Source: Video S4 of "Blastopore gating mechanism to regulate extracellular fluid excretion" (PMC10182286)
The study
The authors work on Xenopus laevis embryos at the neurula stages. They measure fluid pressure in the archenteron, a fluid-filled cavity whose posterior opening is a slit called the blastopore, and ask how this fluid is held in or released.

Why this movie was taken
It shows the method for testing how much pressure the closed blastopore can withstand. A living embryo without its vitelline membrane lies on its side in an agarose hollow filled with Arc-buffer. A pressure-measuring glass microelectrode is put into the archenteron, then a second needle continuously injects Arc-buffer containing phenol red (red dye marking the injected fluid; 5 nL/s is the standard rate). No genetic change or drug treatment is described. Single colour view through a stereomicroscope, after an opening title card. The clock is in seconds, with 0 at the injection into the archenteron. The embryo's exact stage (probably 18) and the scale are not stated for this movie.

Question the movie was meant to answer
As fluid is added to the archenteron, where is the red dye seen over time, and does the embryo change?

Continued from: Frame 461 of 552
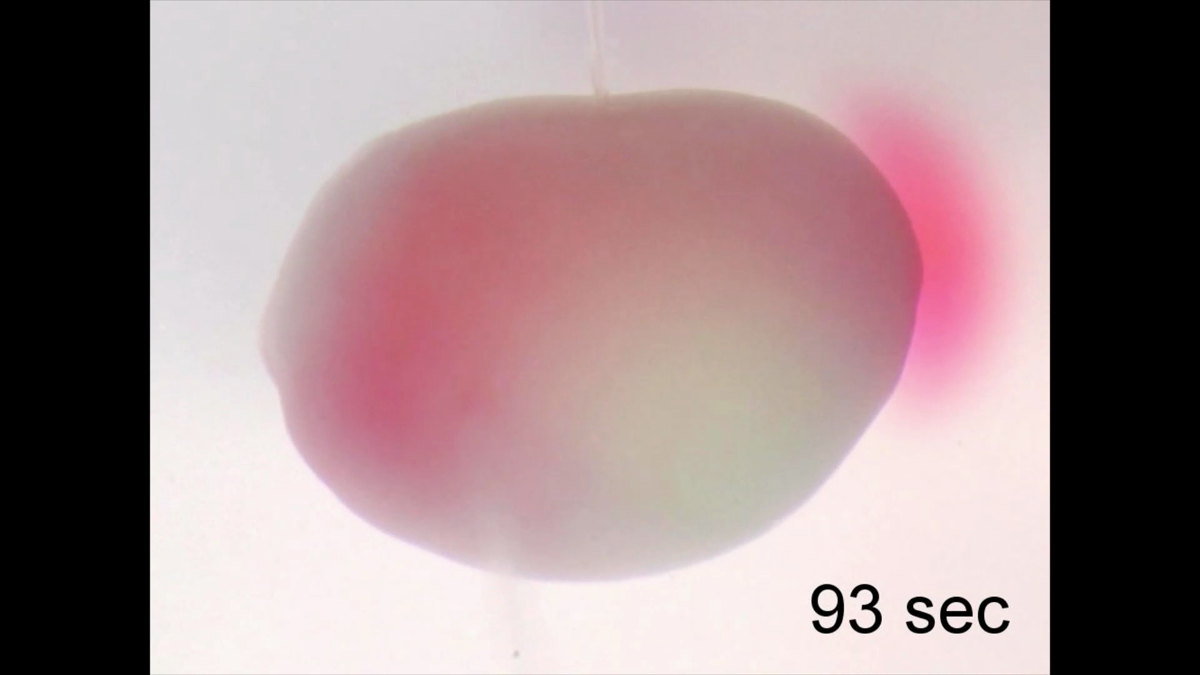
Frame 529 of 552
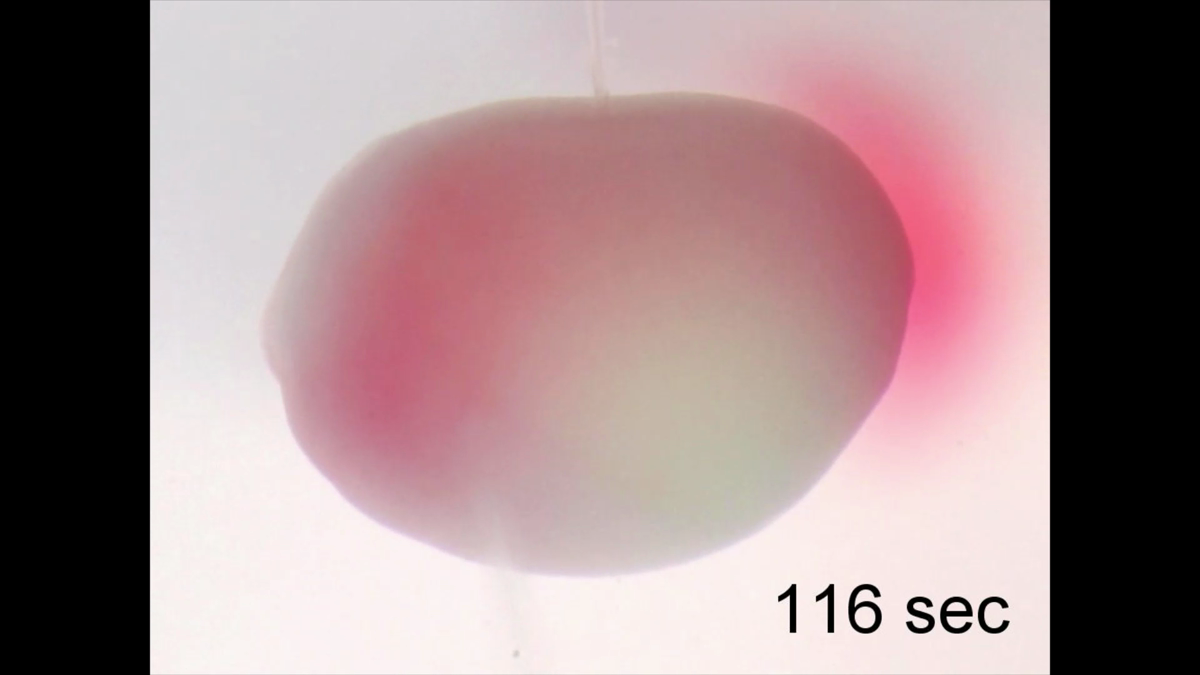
The archenteron keeps venting through the opened blastopore, and the body wall continues its slow recoil. Between 93 and 116 seconds the embryo loses roughly 1.5% in both length and depth, mostly as the posterior and ventral margins creep inward. If the unseen axis follows, that is more than 4% of its volume, so outflow probably still exceeds injection, provided the needle is still delivering at the same rate. The wall therefore behaves at least partly elastically, and pressure is presumably easing.

The blastopore shows no sign of resealing as the load falls: phenol red stays dense against the posterior tip while the plume widens dorsally and ventrally, although lingering dye could contribute. Lips that have separated may need less pressure to stay open than to part, but a tear would look similar. Inside, the tint deepens along the posterior margin and recedes slightly in the anteroventral foregut, fitting drainage toward the hindgut. The needle puncture still shows no local jet; the weak tint over the back remains diffuse, and the posterior plume is spreading toward it.

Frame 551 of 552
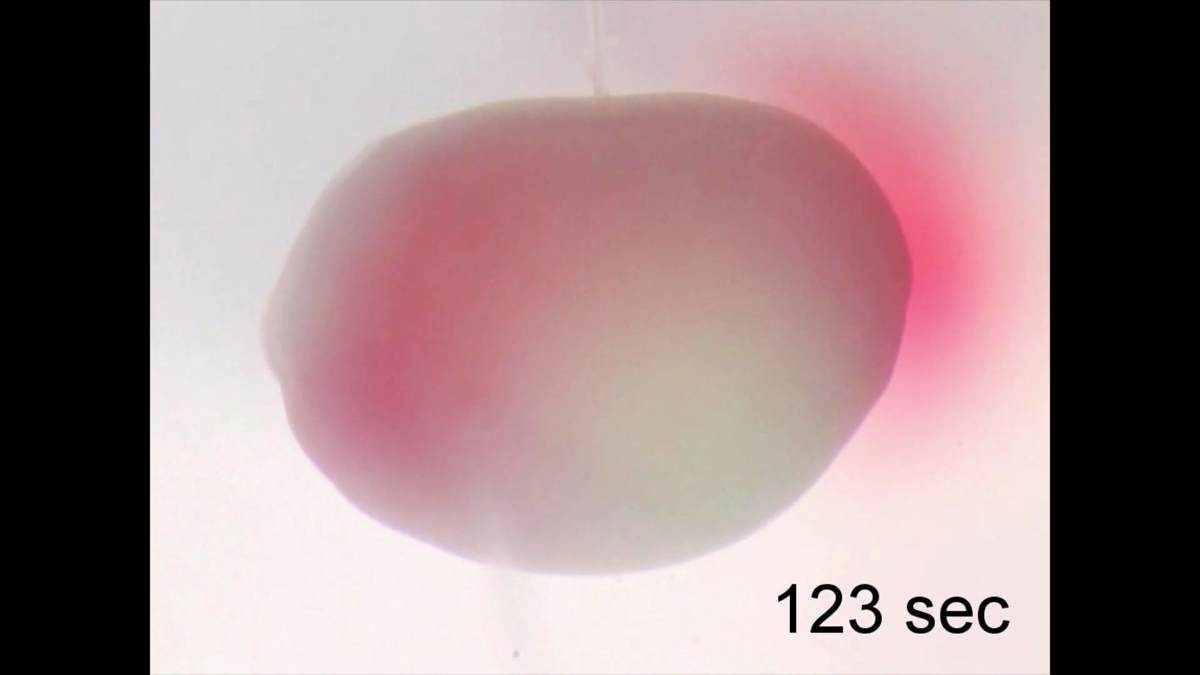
The stretched wall is still slowly recoiling as the movie ends, so the archenteron has not reached a steady state. From 116 to 123 seconds the embryo loses about another 0.4% in length, with a similar small loss in depth, at nearly the pace of the preceding interval. The posterior margin keeps creeping inward, and the body neither swells again nor collapses.

Phenol red stays densest against the posterior tip, though it no longer deepens there, and the plume spreads further along the back. Continued outflow probably replaces dye that disperses into the buffer, although lingering dye could look similar over seven seconds. Because the body is still shrinking, outflow probably still exceeds injection if the needle is still delivering, and there is no sign that the lips have resealed. The foregut and posterior tints persist, so the archenteron still holds much injected fluid. The needle puncture shows no distinct jet, though faint dye in the medium nearby would hide a slow seep.

Overall, the archenteron stored fluid for over a minute before dye escaped posteriorly, which supports a pressure-limited blastopore seal. The threshold pressure, and whether the lips could close again, are not shown.

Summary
The neurula's archenteron behaves like a stretchable reservoir closed by the blastopore. At −7 seconds the embryo is unswollen, with faint phenol red only at the needle. After injection, dye shows beneath the back at about 5 seconds, fills the dorsal cavity by 16 seconds, spreads into the probable foregut around the pale yolky endoderm, and later strengthens in the probable hindgut. The body wall yields gradually: by 70 seconds the embryo is about 7% longer and 9–10% deeper than at −7 seconds. If the unseen axis matched, volume rose by about a quarter, so much of the injected fluid was probably retained.

At about 75 seconds phenol red escapes at the posterior end, in the expected blastopore position, and becomes a broad plume by 93 seconds. Swelling continues for about 5 seconds after the first dye, peaks at roughly 80–82 seconds (about 8% longer and 10% deeper), then reverses. The embryo recoils slowly and is still shrinking at 123 seconds. Stored pressure probably forced the closed lips apart, and outflow then overtook injection.

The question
Dye first accumulates inside the archenteron (frames 229–391, to 70 seconds), without visible escape. It then appears outside the posterior end from about 75 seconds, with the plume evident in frame 461 and persisting through frames 529 and 551. The embryo swells before release and for a few seconds into it, then partly recoils while remaining larger than at the start.

The movie clearly answers where the dye goes and whether the embryo changes. It only partly supports blastopore opening as the mechanism: the lips are not visible, and undyed fluid could have left earlier. The paper's Video S1 supports the reading, since in natural release dye leaves from the posterior end and the blastopore slit is seen open. A weak tint over the back near the needle from about 78 seconds has no clear source, so a slow seep at the puncture is not excluded. The pressure limit is not shown, and one embryo cannot establish a general threshold.

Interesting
1. The embryo recoils only partly, remaining about 5% longer and 7% deeper at 123 seconds than at −7 seconds. It is still shrinking, so this is not a settled size; continued injection, residual pressure or viscoelastic tissue could slow the recovery. The residual swelling is clear, its cause uncertain. Stopping injection while recording pressure and volume, then reloading, would test resealing and elastic recovery.

2. The stretch is uneven. The posterior end moves outward by about 8% of body length before release and the back behind the needle rises, while the anterior end and the needle site hardly move; the resulting shallow dip at the needle persists to the end. The posterior wall may be softer, or the glass and the agarose hollow may hold the rest. I am confident of the pattern but not its cause. Moving the needle, or mapping strain with surface markers, would separate these.

3. The anterior ridges, visible at −7 and 24 seconds, are indistinct by 70 seconds and do not clearly return by 123. Foregut expansion may flatten the folds, but slight rolling, defocus or dye could hide them. My confidence is low to moderate. Membrane-labelled embryos imaged in three dimensions during inflation would show whether the folds deform.

